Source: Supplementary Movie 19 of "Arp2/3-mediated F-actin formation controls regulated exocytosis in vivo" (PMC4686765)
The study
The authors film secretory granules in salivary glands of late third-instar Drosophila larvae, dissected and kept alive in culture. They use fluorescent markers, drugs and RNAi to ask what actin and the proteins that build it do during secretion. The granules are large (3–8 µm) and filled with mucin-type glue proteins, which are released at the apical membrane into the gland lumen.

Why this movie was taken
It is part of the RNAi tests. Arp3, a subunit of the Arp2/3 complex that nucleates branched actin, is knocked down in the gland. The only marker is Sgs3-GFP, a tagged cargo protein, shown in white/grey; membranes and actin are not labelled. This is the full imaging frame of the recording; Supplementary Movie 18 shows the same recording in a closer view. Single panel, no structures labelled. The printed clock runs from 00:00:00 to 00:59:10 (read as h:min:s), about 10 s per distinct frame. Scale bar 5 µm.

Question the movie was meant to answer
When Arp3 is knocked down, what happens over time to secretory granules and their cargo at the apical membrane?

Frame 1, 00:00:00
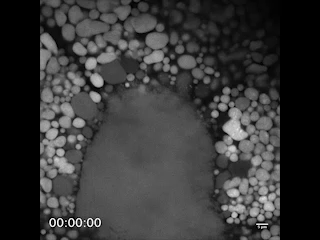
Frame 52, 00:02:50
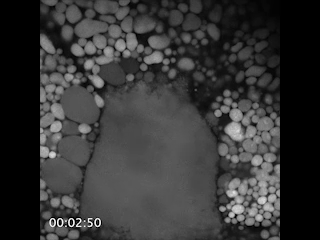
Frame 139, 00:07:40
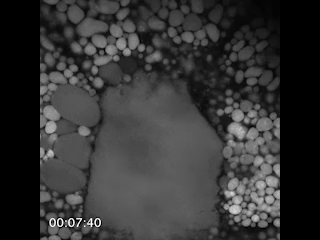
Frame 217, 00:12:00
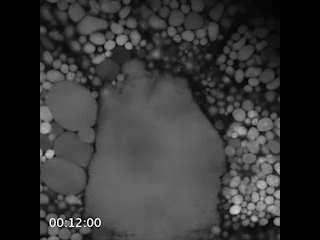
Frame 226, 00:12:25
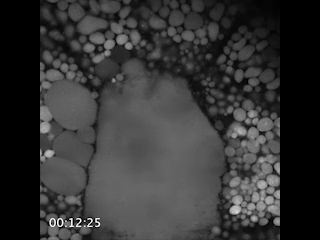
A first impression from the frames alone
Granule membrane area more than doubles in minutes, so membrane must be supplied from somewhere. Seen: one dim compartment goes from about 10 to 16 µm across in under three minutes while staying smooth and taut, and the one nearest the closed end later reaches about 24 µm long. If roughly spherical, 10 to 16 µm means about 2.5 times the surface area. Known: a lipid bilayer stretches only a few percent before it ruptures, so water or pressure alone cannot explain this unless the membrane was folded in reserve. Few visible neighbours disappear in step with the growth. Inference: apical plasma membrane may flow through the pore into the fused granule, the reverse of the normal folding of granule membrane into the surface. Branched actin may then normally act as a barrier or ratchet that sets the direction of membrane flow, as well as helping to squeeze cargo out. Fusion with granules out of plane is the main alternative.

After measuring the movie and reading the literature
Stuck glue granules balloon, membrane source unknown
In one fly salivary gland lacking Arp3, all three glue-filled compartments measured grew two- to five-fold in visible area within about six minutes; the authors already reported such swelling, and where the extra membrane comes from cannot be told from this movie.

The tests that would decide this, a membrane marker, photobleaching of the apical surface, and volume imaging, cannot be run on this one-colour, one-plane movie. What follows separates what is seen from what is guessed.

Seen: when Arp3 is depleted, granules open to the lumen do not collapse but inflate. In this gland 3 of 3 measured compartments grew, by 2.5, 5.4 and 2.8 times in section over about six minutes. The close-up of the same recording gives 5.7 times for the middle one; its scale bar disagrees by about 1.4 in length. Granules at the top and right keep their size, but the six surviving on the same flank shrink slightly (0.88) and one dim body shrinks, so local movement through the focal plane may inflate the ratios.

A bilayer stretches only a few percent (established), so real growth needs added membrane. The claim that few neighbours vanish is not supported: bright granule area on the flank halves and only 6 of 47 granules remain tracked, against 28 of 65 and 23 of 46 elsewhere. Some were merely displaced. But neither is fusion demonstrated: no unambiguous fusion into the three bodies was seen, and one fading granule is ambiguous.

A budget shows that granules would suffice. The bodies stay near lumen brightness while estimated volume rises 3.8-13.5 times. If granules brought that cargo, they would bring 1.3-4.3 times the membrane needed. Lumen content entering through a pore would look equally bright, so this does not refute reverse flow. Against free exchange, neighbouring bodies later differ in brightness, and lumen area does not fall, a weak test.

The paper reports no compound fusion with Arp3 RNAi. One pair of dome lobes loses its wall at frames 423-487. This looks like merging, but is a single event and the wall may have left the plane.

Ballooning also appears in one movie each of Arp2 RNAi, WASp RNAi (by eye) and latrunculin A, not in sampled frames of one control. The authors report it, show this granule in Fig. 5a and plot size in Supplementary Fig. 6b; Supplementary Figs 7 and 8 were read only as legends. Later work reports modest normal swelling and pore defects after Arp2/3 loss, and a review invokes actomyosin against hydrostatic pressure.

Verdict: published swelling, a fair question about membrane supply, and an untested mechanism at about 15%.

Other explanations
1. Lumen content and apical membrane enter through an open pore (the reader's idea), about 15%. For: brightness matches the lumen while estimated volume rises 3.8-13.5x; smooth growth; the paper shows dextran entering fused granules and PIP2 on fused membrane in other glands. Against: neighbouring bodies later differ in brightness from each other and from the lumen; in-plane lumen area does not fall (1929 -> 2042 um2; weak, one plane). PIP2 spread is lipid mixing, not net area flow.
2. Larger bodies moving or bulging through the focal plane as the main cause, about 20%. For: one plane; left-flank survivors shrink slightly (0.88, n=6) and body D shrinks. Against: top and right controls stable; 3 of 3 bodies and three other perturbations enlarge; the paper plots average enlargement over 14 Arp3 events.
3. Unfolding of reserve granule membrane, about 5%; not resolved.
4. Mixtures or other, about 10%. Pure stretching is excluded as sole cause by bilayer limits; pure water dilution by constant brightness.

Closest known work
Nearest: PMC4686765 (source, opened in part): same granule and enlargement, plotted; no area argument found.
PMC10501449 (opened in part): same gland; wild-type granules swell at fusion (example: 27% in 2D area, 47% in 3D volume); Arp2/3 loss gives unstable pores, kiss-and-run, full collapse and stalled granules, with narrow pores (about 0.5 um) under high-dose inhibitor. No several-fold ballooning or reverse flow in the passages read.
PMC7348895 (review, opened in part): actomyosin integrates vesicle membrane against high hydrostatic pressure; cites Ebrahim et al. on membrane-tension gradients (not opened; not returned by search).
PMC10038153 (opened, no hit for the swelling or compound terms).
Left as new: only the question of where the area comes from and a rough budget for it; no new mechanism is shown.

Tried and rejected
- Global focus or zoom drift: against it, stable top and right granules; local change on the left flank not excluded (n=6, ratio 0.88).
- Simple water dilution: rejected by constant brightness.
- Lumen shrinkage as a sign of backflow: not found; weak test.
- Stepwise growth as a sign of discrete fusions: median step small, but the largest jumps were not separated from segmentation errors, so not used as a test.
- The segmentation sometimes cut the upper body (for example frames 25 and 151); outliers were removed by running median in a check.
- First Movie 18 track began on the wrong body; redone.
- Backward tracks in other movies rough; WASp failed.
- Could not be run: membrane label, photobleaching, volume imaging.

